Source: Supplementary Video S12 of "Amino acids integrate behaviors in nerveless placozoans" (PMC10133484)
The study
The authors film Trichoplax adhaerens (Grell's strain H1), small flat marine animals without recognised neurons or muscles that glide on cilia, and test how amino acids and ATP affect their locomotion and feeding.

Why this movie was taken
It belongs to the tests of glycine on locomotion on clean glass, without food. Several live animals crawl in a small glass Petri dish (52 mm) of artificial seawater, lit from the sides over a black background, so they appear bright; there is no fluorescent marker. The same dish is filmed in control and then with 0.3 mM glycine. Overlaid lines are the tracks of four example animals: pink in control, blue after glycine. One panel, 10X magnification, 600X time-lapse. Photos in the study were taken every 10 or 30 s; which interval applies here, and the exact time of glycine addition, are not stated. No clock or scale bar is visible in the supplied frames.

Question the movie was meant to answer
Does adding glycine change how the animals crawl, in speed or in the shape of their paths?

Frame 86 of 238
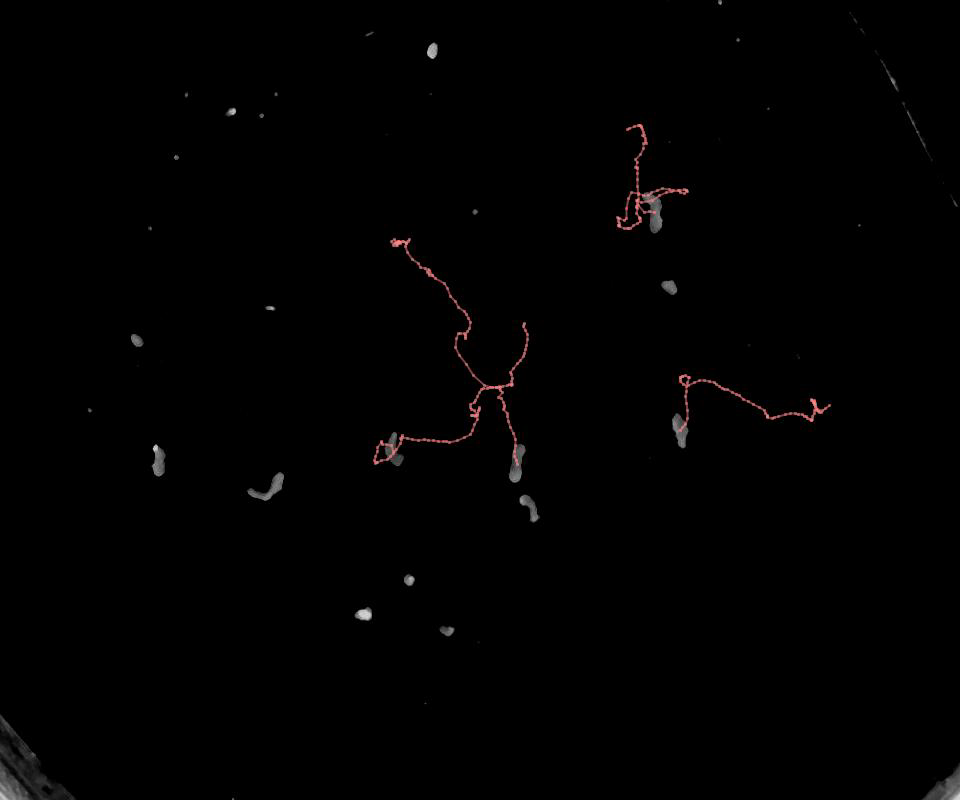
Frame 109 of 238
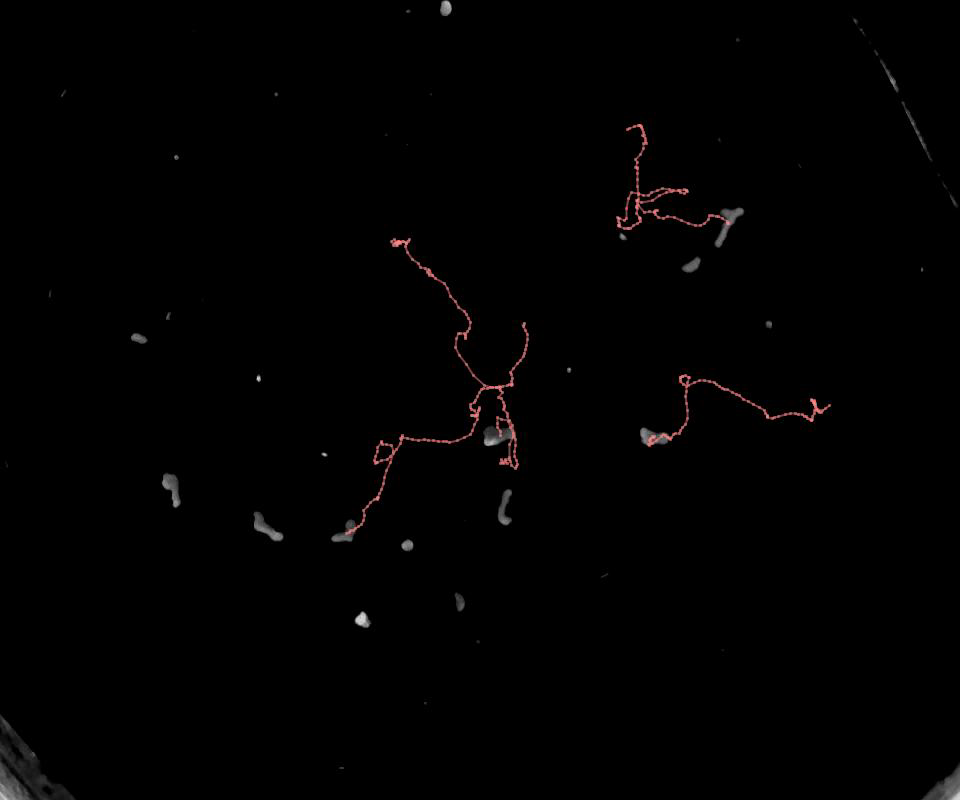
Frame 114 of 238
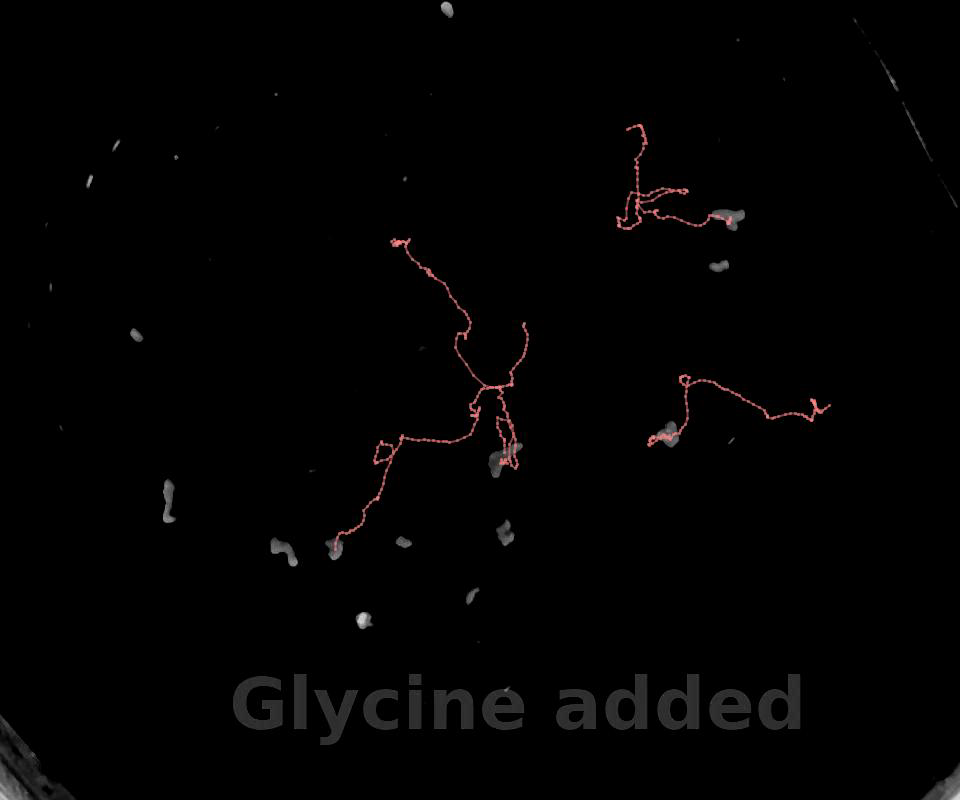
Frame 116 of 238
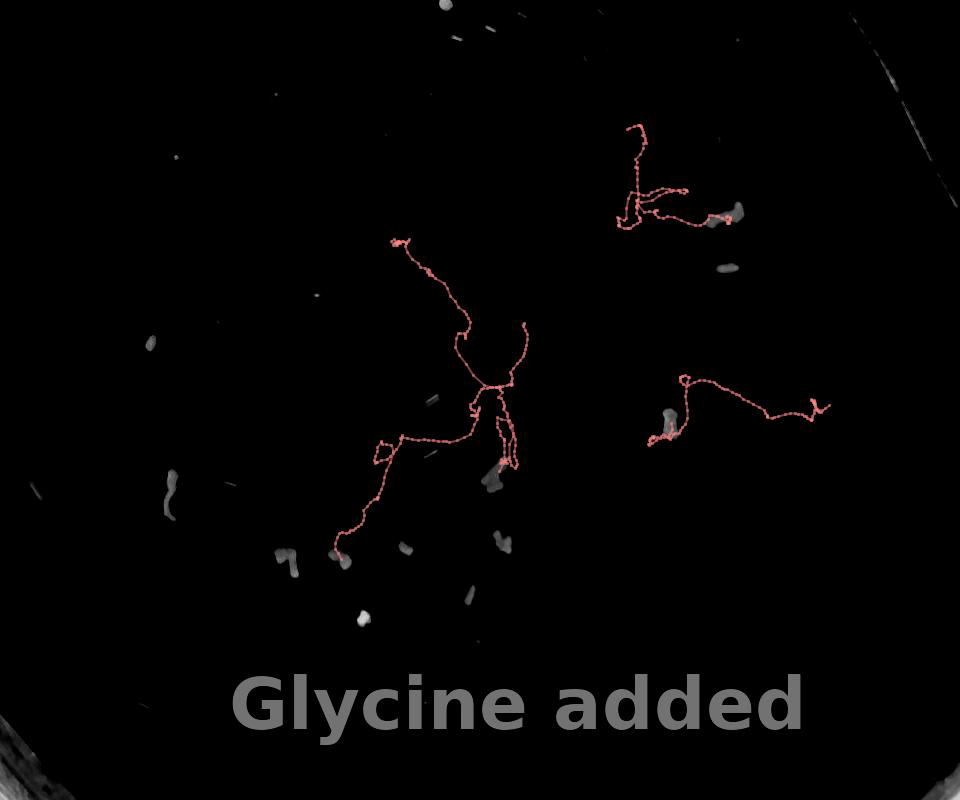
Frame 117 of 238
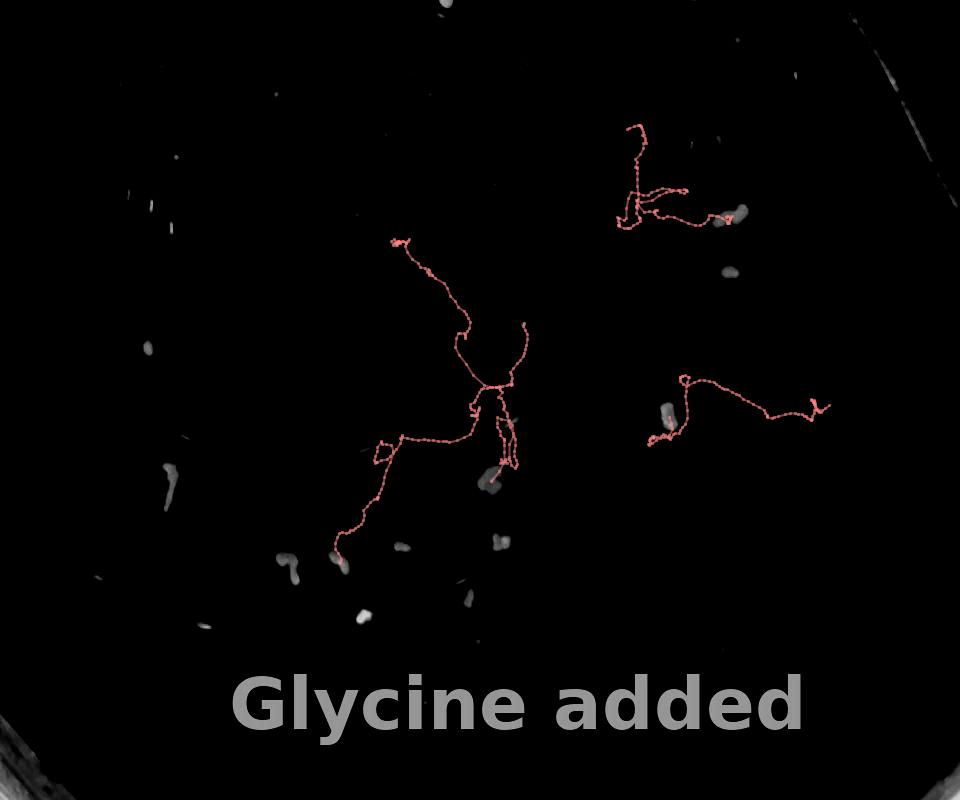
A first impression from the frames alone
Reversals often return almost along the animal's own track, which could reflect a two-ended motor state or its own mucus trail. Several reversals do not merely change heading: the new path lies on or close beside the old one, in both control and glycine. This is not what unbiased reorientation would most often give. An elongated body may keep two opposing ciliary groups, so that when one yields the other pulls it straight back. Alternatively, mucus left on clean glass may guide the cilia or ease gliding. Mucus secretion by the lower epithelium is established, but no trail is visible here. The trail idea also predicts a speed difference between fresh and already crossed glass, which would confound a control-versus-glycine comparison because more of the glass has been crossed later.

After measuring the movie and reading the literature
Placozoan path retracing not shown to exceed chance
In this dish some crawling placozoans slide back along their own path for up to about one body length, but the amount of retracing (14 of 441 path steps) is about what their ordinary steps and turns predict (16), and the return path lies no closer to the animal's own track than to a borrowed one.

Trichoplax has no head or fixed front, and its lower cilia can beat in any direction. The first reader saw animals turn and come back along their own track, and proposed either a two-ended motor state or guidance by mucus. The decisive tests (washing or staining the glass, watching the cilia) cannot be done on this movie, so cause stays untested.

The examples exist. Tracking the bodies themselves, I find that the uppermost animal slides out and back about one body length around frame 68, the upper-left one around frame 206, while the fourth returns half a body length at frame 143 before peeling off. The remaining named case, near frame 99, is different: the animal touches another at frames 94-96 and 98 and they part.

An excess was not found. Movie 12 has 14 retracing steps of 441; walks with the same steps and turns give 16, as do walks whose large turns have no preference for straight back. The test finds a planted retrace, but its intervals allow anything up to about twofold. After 26 reversals, the outgoing path lies no closer to the animal's own incoming path than to a borrowed one. Of 30 reversals, 28 retrace no more than one body length, so most overlap is the centroid shifting within space the body had occupied.

A two-ended body should reverse along its long axis. At sharp reversals the axis lies within 30 degrees of the outgoing path in 12 of 30, against 10 at random. One bar-shaped animal fits the idea; it is not the rule.

Several results lean the other way. Movie 12 has extra near-180-degree turns at a third of a body length (19 vs 3) and more sharp reversals per path than Videos 4 and 11. Video 4 shows 16 retracing steps against 11.6, and 9 parallel re-uses of own path against 3.1. Animals on their own crossed glass move at 1.41 times their mean, above 1.16 in surrogates, but in two animals and 34 frames; glass crossed by others gives no gain in control.

The paper already reports that mucus-conditioned glass triples speed (Fig 2F) and that slow spells coincide with sharp turns (Fig 2C); Fig 8 shows hairpins in both conditions without analysing them. Stained trails are known. I found no paper on retracing in placozoans.

Shown: reversals happen, with retracing near chance in this movie. Inferred: the leading side simply changes. The reader's worry that crossed glass confounds before-and-after comparisons follows from the paper's own Fig 2.

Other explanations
1. Two-ended motor state along the body axis (about 10% as a general rule). For: A at 66-80 is a bar sliding lengthwise out and back; the long axis is biased to heading (49-53% of frames within 30 deg in movie 12, up to 84% elsewhere). Against: at sharp reversals the axis lies within 30 deg of the outgoing path in only 12 of 30 and of the incoming path in 12 of 30 (10 expected at random; medians 44 and 37 deg; list); D at 146-154 has a trailing arm. Weak test: the axis is read at the apex, where shape is changing. Persistence of two ciliary groups is untested.
2. Own mucus trail guides the animal (about 4%). For: trails are known (PMC6737977); Video 4 parallel steps 9 vs 3.1. Against: no paired closeness in 26 reversals, no excess retracing, and fewer self-revisit frames than surrogates in movie 12 (34 vs 85 [41-131]).
3. Own trail speeds gliding locally (about 8%; separate from retracing). For: movie 12, 34 frames at 1.41 x own mean vs 1.16 [1.03-1.30] in surrogates keeping the speed sequence (0 of 150 as high). Against: 2 of the tracked animals only, one including the contact event; glass crossed by other animals gives 1.01 in control and 1.18 in glycine, 1.00 and 0.94 in Video 4; Video 4 start 1.30 vs 1.19 (p=0.16), 12 h 0.82 vs 0.97.
4. Tracking artefact: part of B at 90-104 only; A 68, B 206 and D 143 are seen in the bodies.
5. Collision: B at 94-99, n=1, inferred from timing.

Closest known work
Nearest opened: PMC10133484 (source): same animals, sharp turns at slow spells, mucus-conditioned glass speeds gliding; differs in not testing retracing or local trails. PMC6737977 (opened passages): stained mucus trails behind gliding Trichoplax, mucus needed for gliding; no trail-following found in those passages. PMC10089153 (opened passages): no axis of symmetry, cilia able to beat in any direction, collective order varies with size; no retracing found. Not opened, abstracts only: PMC4558020, PMC5612019, PMC8864292. Left as new: only this negative measurement of retracing in three movies; no new phenomenon.

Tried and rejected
First segmentation masked out the drawn lines and lost the four tracked animals; replaced. Turn angles at four chord lengths: surplus near 180 deg only at 10 px in movie 12. Four surrogate walks: no excess. Cross-paired arms: no guidance. Raw crossed-versus-fresh speed looked like 1.4x; surrogates alone give 1.16 and others' tracks give 1.01 in control. Control versus glycine: 8 vs 7 sharp reversals (<30 deg, 20 px arms); no difference claimed. My masks can merge touching bodies; identities after contact were not verified for animals without a drawn track.

